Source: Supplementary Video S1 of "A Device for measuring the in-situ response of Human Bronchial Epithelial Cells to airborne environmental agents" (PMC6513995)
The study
The authors build an exposure chamber with windows above and below the culture, so that normal human bronchial epithelial cells, grown at an air-liquid interface until they include ciliated, goblet, basal and clara cells, can be imaged while aerosols flow over them.

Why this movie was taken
It tests the imaging used for ciliary beat frequency. The culture is filmed from above during exposure to cigarette smoke, with oblique white-light illumination and a 20x objective, focused about 1 µm above the cells. There is no fluorescent label. Each pixel's intensity over time was high-pass filtered at 6 Hz, which removes steady and slowly varying background; mid-grey means little fast change, and brighter or darker means fast intensity change. Single panel. Images for beat frequency were recorded at 160 frames per second; the movie's playback speed and any frame skipping are not stated, and no clock is printed. Scale bar 10 µm.

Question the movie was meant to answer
After filtering, can ciliary motion be detected, and if so where in the field and how does it vary over time?

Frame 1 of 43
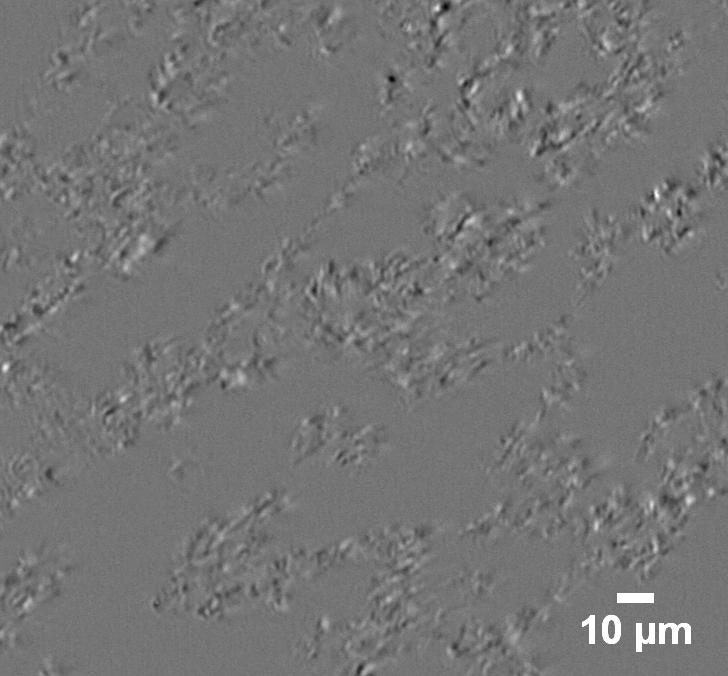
This culture rebuilds the airway lining, in which ciliated cells work beside mucus-secreting goblet cells, clara cells and basal cells that lie beneath and renew the layer. In airway epithelium generally, each ciliated cell carries a couple of hundred cilia about 6-7 µm long. Dynein motors, powered by ATP, slide the microtubule doublets inside each cilium and bend it in a fast power stroke and a slower recovery stroke, typically around 10 times a second. Together the strokes push mucus and trapped particles along. The experiment asks whether this beating can be detected from above while smoke passes over the cells.

The ciliated cells appear active now: after the 6 Hz filter, fine streaks of opposite contrast lie side by side in patches and narrow bands, as expected from tufts of cilia caught at different stroke phases. The smallest isolated patches span roughly 10-25 µm, so they probably hold one to a few cells, while larger ones join many. The smooth areas between them, some tens of micrometres wide, are probably covered by non-ciliated cells, though still, slow or out-of-focus cilia would look the same. One frame cannot give beat frequency or direction, and without a pre-smoke baseline it says nothing about smoke's effect.

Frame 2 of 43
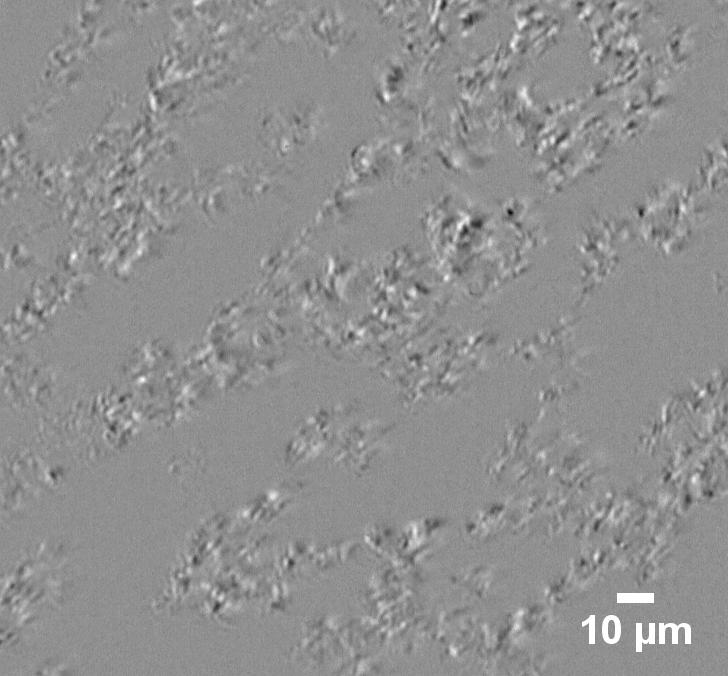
The ciliated cells keep beating while staying in place. The patches and narrow bands hold nearly the same outlines, yet the fine streaks within them have been replaced by a new pattern that cannot be matched one for one. This fits cilia rooted by basal bodies in the apical surface of stationary cells, with each shaft now at another point in its stroke. Drifting mucus would more likely have carried whole patches along. Neighbouring streaks still differ in contrast and no patch switches as a unit, so I see no field-wide synchrony.

The broad smooth areas remain quiet, which modestly strengthens the reading that non-ciliated cells cover them. A few compact dark or ring-like spots within active patches could be mucus or debris jostled by the cilia, or just tufts seen end-on.

Because the interval is unknown, these two frames give neither beat frequency nor stroke direction, and they show no clear slowing or loss of beating under smoke.

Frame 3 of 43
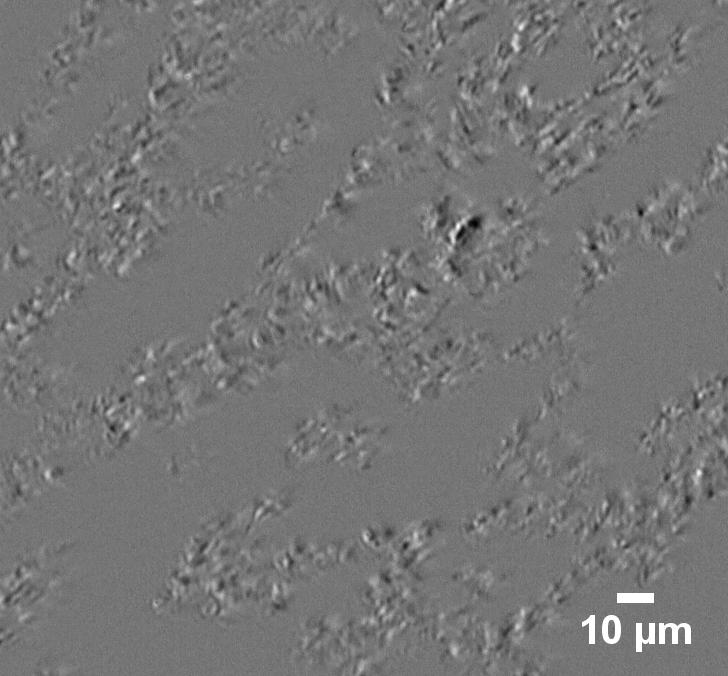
The ciliated cells are caught only slightly later in the same stroke. Unlike the previous interval, most streaks keep their place and contrast, with small changes in strength, so this interval must be much shorter than a beat and the frames cannot be evenly spaced. No patch is lost or recruited. The quiet areas darken evenly, a field-wide offset rather than a cellular response.

In part of the central patch, several short streaks lie roughly parallel, light and dark alternating about 3 µm apart, so like contrast repeats about every 6 µm. They may be bundles of cilia bending in a shared direction, which would suggest local alignment, but neighbouring groups point differently and coordination cannot be tested from this.

Of the compact spots noted earlier, the dark dot at the edge of the central patch loses about half its contrast but stays in place, while a strong dark-bright pair within the patch persists and sharpens. Both could be mucus or debris held there and shaken by the cilia beneath, though a large-amplitude tuft could look similar. Nothing seen here shows net transport.

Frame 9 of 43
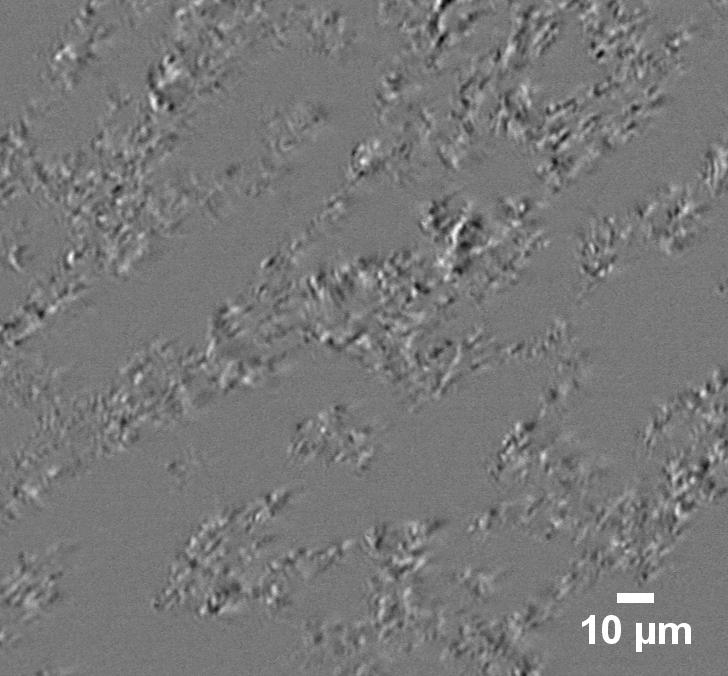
The ciliated cells appear to complete about one beat in this interval. Their streaks reverse contrast in place at frame 4, hold that pattern through frame 6, reverse again at frame 7, and by frame 9 partly resemble frame 3. No patch drops out or spreads, so there is still no visible sign that smoke is stopping them. Rises and falls in overall contrast affect the grain of the quiet areas too, so they are display scaling rather than stroke phase.

Single sites show the same return. The dark dot at the central patch's edge reappears at frame 7 within half a micrometre of its earlier place. The dark half of the strong pair is gone from frames 4 to 7 and is back at frame 9, now beside a bright streak. Rooted tufts, or particles held on them, would do this; passing mucus would not return.

Local alignment now looks more likely. At one end of the central patch, steep parallel streaks keep much the same orientation, while the band nearer the top keeps a more diagonal grain. Between most of the closely spaced frames the steep streaks also slide sideways by about half a micrometre, toward the body of the patch. Bundles sweeping in turn, a short travelling wave, would look like this, as would one half of each stroke showing more strongly than the other.

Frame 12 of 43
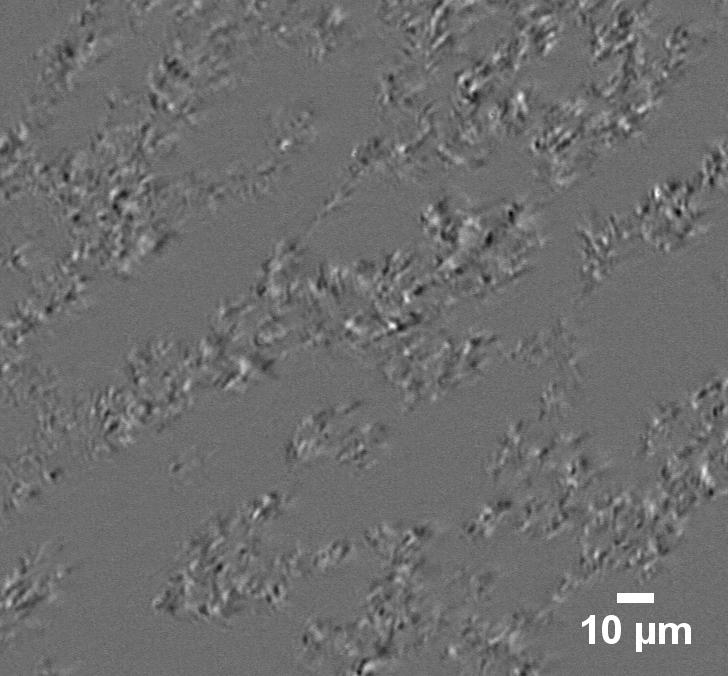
The ciliated cells keep beating at the same anchored sites, with no patch lost, gained or spreading, so smoke still has no visible effect on where cilia move. Their streaks reverse contrast at frame 10, hold at frame 11, then change again by frame 12, as expected part-way through a further beat. A compact dark spot with a bright flank in the central patch flashes at frame 10 within half a micrometre of its place in frame 4, which suits a rooted tuft, or a particle held on one, returning to the same point of its stroke.

The closely spaced streaks at one end of the central patch keep their orientation while their contrast is redrawn, further support for a locally shared bending axis.

A thread of activity only a few micrometres wide joins the upper patch to the central one along the edge of a quiet area. It changes from beaded streaks to a finer line without leaving its place. It may be a strip of cilia bordering a large non-ciliated cell, or a mucus strand tugged by the tufts at both ends; its thinness leans slightly toward mucus.

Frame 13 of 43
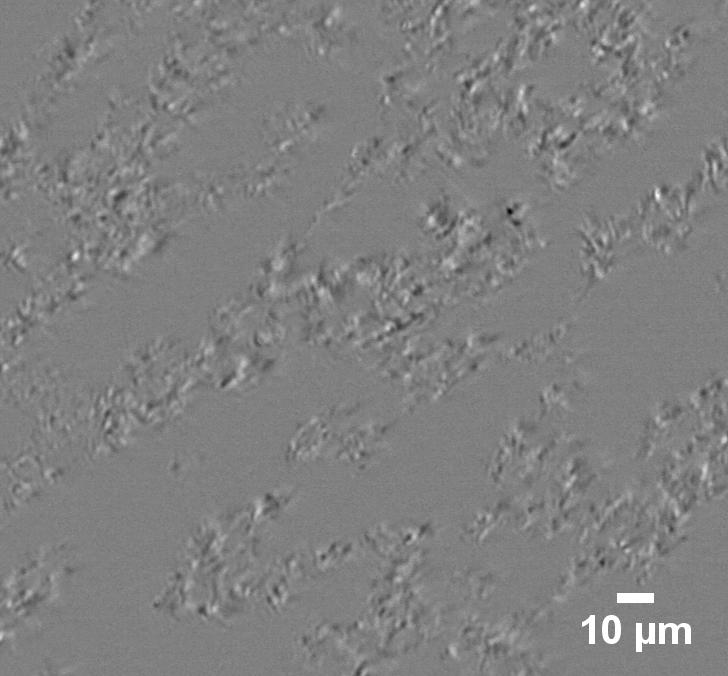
The ciliated cells are again caught slightly later in the same stroke: most streaks keep their place and contrast, and the patches hold the same outlines, with no recruitment, loss or visible smoke response. The weaker contrast across all patches fits display rescaling, perhaps set by one unusually dark spot, rather than weaker strokes.

That spot is the dot at the edge of the central patch, which deepens in place. It was dark here in frames 2 and 7 and pale in frames 4 to 6 and 10 to 11, so it returns about every five frames. A tuft rooted there, or a particle held on one, explains this better than loose debris.

The small group beside the central patch, across the quiet gap, still shows splayed streaks about 5-7 µm long. That is close to a cilium's length, so they may be bundles lying partly side-on. The fan keeps its general form, suggesting that bending axes can spread even within a small group.

From this group a faint thread now reaches toward the band below, and the earlier thread stays put. A second fine link crossing a quiet area slightly favours mucus strands tugged by tufts, though sparse cilia along cell borders remain possible.

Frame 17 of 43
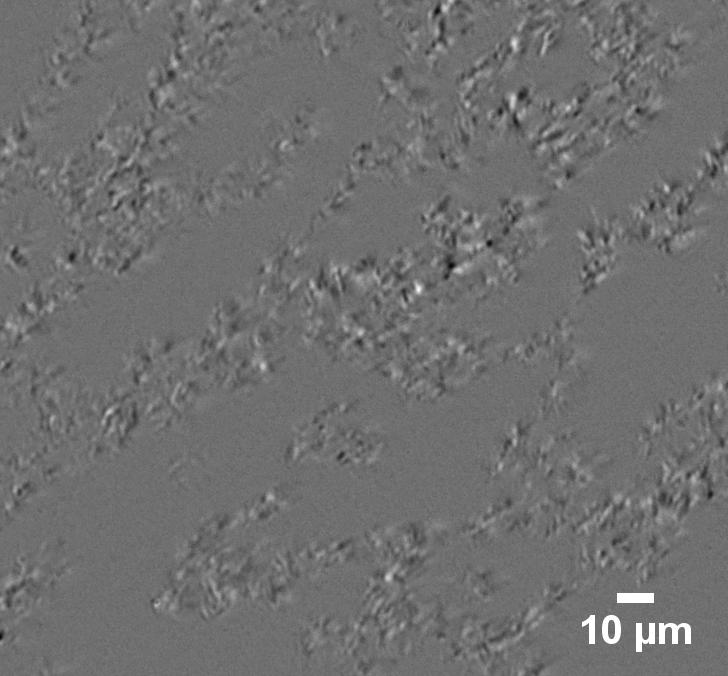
The ciliated cells keep beating at the same sites, with no patch lost or recruited and still no visible response to smoke. The streaks inside each patch change between frames 13 and 14, hold at 15, then partly reverse at 16, while quiet areas shift evenly in brightness, as display scaling would produce.

One spot in the central patch shows anchored motion clearly: it stays dark, then turns bright without moving more than about a micrometre. A rooted tuft moving between stroke phases, or a particle held on one, would do this; carried mucus would leave. Another spot, more than 10 µm from the one at the patch's edge, turns very dark at frame 16 just where it did in frames 4 and 10. Since each spot keeps returning to its own site, these are separate tufts, or particles held on them, flashing in turn rather than one particle hopping between them.

Along the quiet area enclosed by the upper patch, slanted streaks keep a shared grain while their contrast changes, suggesting another locally aligned group.

I should withdraw the second thread as support for mucus: it does not persist as a continuous link to the band. The first thread stays put but becomes beaded again, which suits a row of sparse cilia at least as well as mucus.

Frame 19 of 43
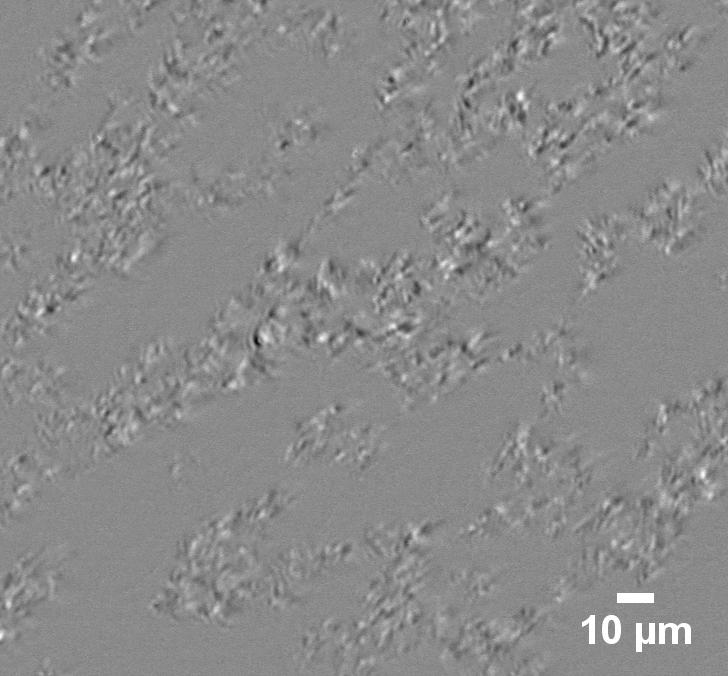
The ciliated cells move through roughly half a beat: across the field, streaks that were light in frame 17 tend to be dark in frame 19, and the reverse, at the same sites. No patch is lost or recruited, so there is no visible response to smoke. In the central patch, the spot that had switched from dark to bright is dark again, and the very dark spot near it is now pale, both in place. Such paired reversals are what rooted tufts, or particles held on them, should show.

At the end of the central patch where it meets the neighbouring band, a dark arc now curves around a bright area, together several micrometres across. A faint pale arc lay on the same curve in frame 17, so this too is a reversal in place rather than an arrival. A rounded edge differs from the usual short streaks, so a mucus globule or piece of debris rocked by cilia is plausible, though a tuft making a large stroke remains possible. It shows no transport.

The steep parallel streaks at this end of the patch look broader but keep their orientation, and the slanted grain beside the upper enclosed quiet area persists, so local alignment holds in both.

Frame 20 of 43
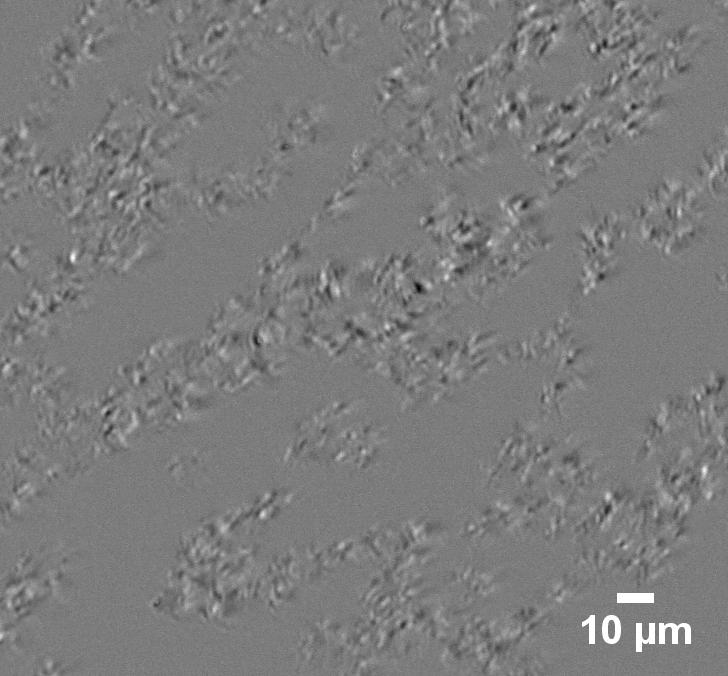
The ciliated cells are caught slightly later in the same stroke: most streaks keep their place and contrast, and no patch is lost or recruited, so smoke still has no visible effect on where cilia move.

A compact spot in the central patch deepens to very dark within about a micrometre of the same place, with a brighter flank beside it. A tuft rooted there and making a large stroke explains this more simply than debris arriving from elsewhere, though a particle held on the cilia would also fit. The dark arc where this patch meets the neighbouring band weakens but stays put, so whatever makes it is not being carried away.

Beside the upper enclosed quiet area, the slanted streaks form clearer parallel rows, again favouring a locally shared bending axis. The thread is now interrupted near the central patch, while its short splayed streaks stay in place. That leans further toward sparse cilia than a taut mucus strand, though a strand could escape detection where it moves little.

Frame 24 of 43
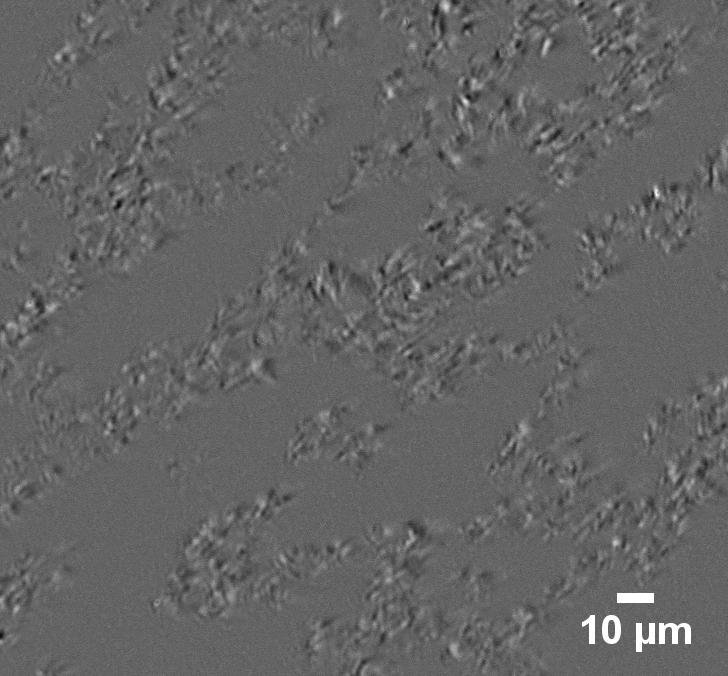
The ciliated cells keep beating at the same sites, with no patch lost or recruited and so no visible response to smoke. Their streaks reverse contrast between frames 21 and 22 and then change gradually. The evenly darker quiet areas again suggest display scaling.

The dark spot in the central patch holds its place, then gives way to a bright one within about a micrometre. Two other sites flash dark at frames 22 and 23: one near the patch's far end, and a larger one with a bright cloud beside it. Both are returns. The first has darkened about every five frames and the second every six (frames 4, 10, 16, 22), each within about half a micrometre of its own place. They were opposite in phase at frames 4 and 10 but are dark together now, so two tufts about 22 µm apart seem to beat at different rates. The bright cloud is broad for one tuft and could be mucus heaved by it, but it follows no path showing transport.

The rounded feature at the junction with the neighbouring band has turned to a bright arc around a dark core at frame 22 and fades by 24, so it too is rocked in place. The steep parallel streaks keep their orientation. The thread re-forms as a fine line after being beaded, leaving both sparse cilia and mucus open.

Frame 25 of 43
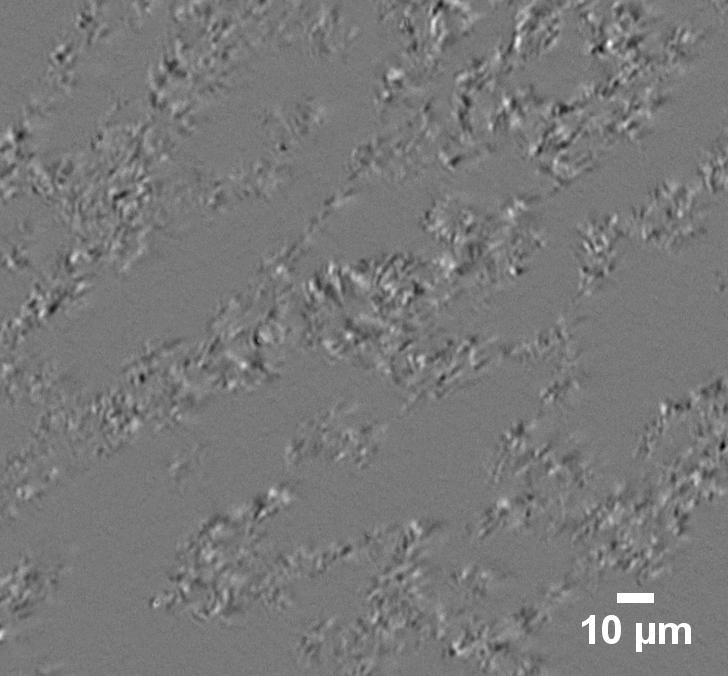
The ciliated cells have moved to a partly opposite point of the stroke: many streaks reverse contrast in place, with no patch lost or recruited and still no visible response to smoke. At the lower edge of the upper patch, a compact dark-bright pair, a few micrometres across, reverses its contrast almost in place, and the bright spot in the central patch turns dark. Rooted tufts sweeping to the other side of their stroke would do this, as would particles rocked on them; passing mucus fits less well. The rounded feature at the junction with the neighbouring band shows its dark arc again.

At the end of the central patch, the steep parallel streaks return more strongly, and the slanted rows beside the upper enclosed quiet area lengthen, both supporting locally shared bending axes. Elsewhere in the central patch, streaks now ring a small rounded group roughly 10 µm across, perhaps one cell's tuft, though one frame cannot establish that.

The thread breaks into dashes again without leaving its place. Another fine line shows more clearly between the central and upper patches, but sparse border cilia and a tugged mucus strand remain equally possible.

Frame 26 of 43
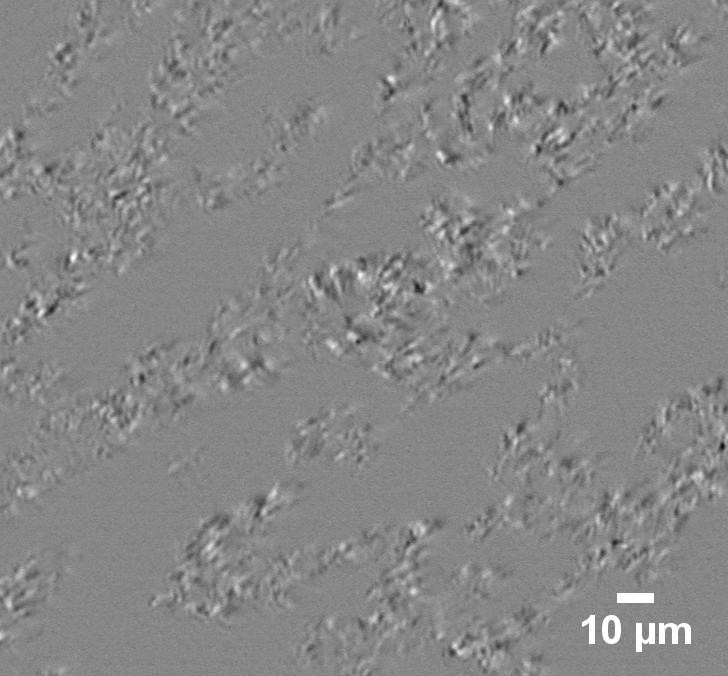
The ciliated cells are caught slightly later in the same stroke: most streaks keep their place and contrast, with no patch lost or recruited and still no visible response to smoke. Within the central patch, one compact spot deepens to very dark in place and gains a bright flank, while the dark-bright pair at the upper patch's lower edge keeps its polarity as its bright side strengthens. Both fit tufts rooted there, or particles held on them, rather than passing mucus.

The steep parallel streaks at the end of the central patch keep their orientation, again supporting a shared bending axis. The ring I tentatively read as one cell's tuft is less distinct, though most of its streaks are still there, so its rounded outline alone does not define a cell.

The thread loses its half nearest the central patch, while fine paired lines remain toward the upper patch. Its segments can therefore vary separately, which leans toward sparse border cilia over one taut mucus strand, though part of a strand could simply be moving too little to pass the filter.

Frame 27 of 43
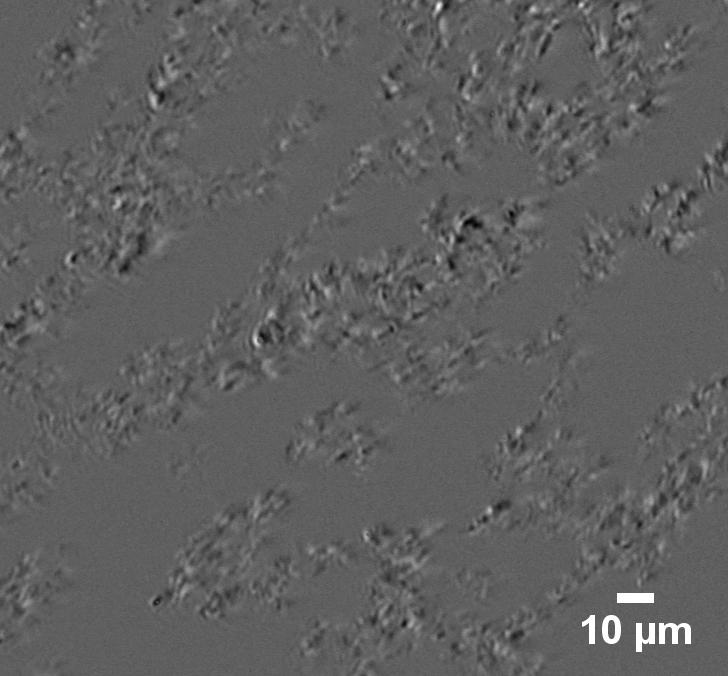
The ciliated cells keep beating from the same sites, with no patch lost or recruited and still no visible response to smoke. Many streaks change contrast in place as the stroke moves on. The weaker contrast in most patches comes with an even darkening of the quiet areas, so display scaling explains it better than weaker strokes.

Where the central patch meets the neighbouring band, the rounded feature, about 7-8 µm across, has reversed again, from a dark arc around a bright area to a bright crescent around a dark core. It has swapped this way at one site since about frame 16, so a mucus globule or piece of debris held there and rocked by each beat becomes more plausible, though the large stroke of a tuft could look similar. In the patch's upper lobe, a dark arc with a bright flank flares where a dark mark has come and gone before (frames 3, 15 and 21), while the very dark spot and the upper patch's dark-bright pair fade. None leaves a path showing transport.

The thread's missing half returns along the same line as a beaded strand, so it had only dropped below detection, which leaves sparse border cilia and mucus both open.

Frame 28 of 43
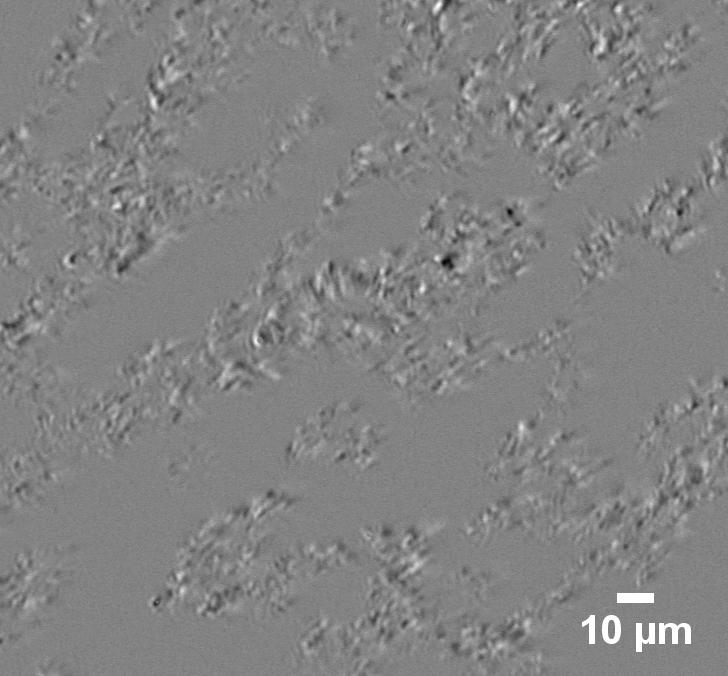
The ciliated cells are caught slightly later in the same stroke: most streaks keep their place and contrast, with no patch lost or recruited and still no visible response to smoke. The even brightening of the quiet areas is display scaling.

In the central patch, a faint dark spot with a bright flank deepens to very dark within about 2 µm of its place, while the dark arc some 12 µm away vanishes. It lies at the site that flashed dark in frames 4, 10, 16 and 22, so a tuft, or a particle held on one, returning every beat explains it better than debris hopping over from the arc. A second dark spot nearby also holds its place and becomes more compact.

The rounded feature at the junction with the neighbouring band keeps its crescent and core, though fainter. Its persistence slightly favours a trapped globule or particle over a brief tuft stroke, and it shows no transport.

Steep parallel streaks at the end of the central patch and slanted rows beside the upper enclosed quiet area both sharpen in their usual orientations, consistent with bending axes shared locally.

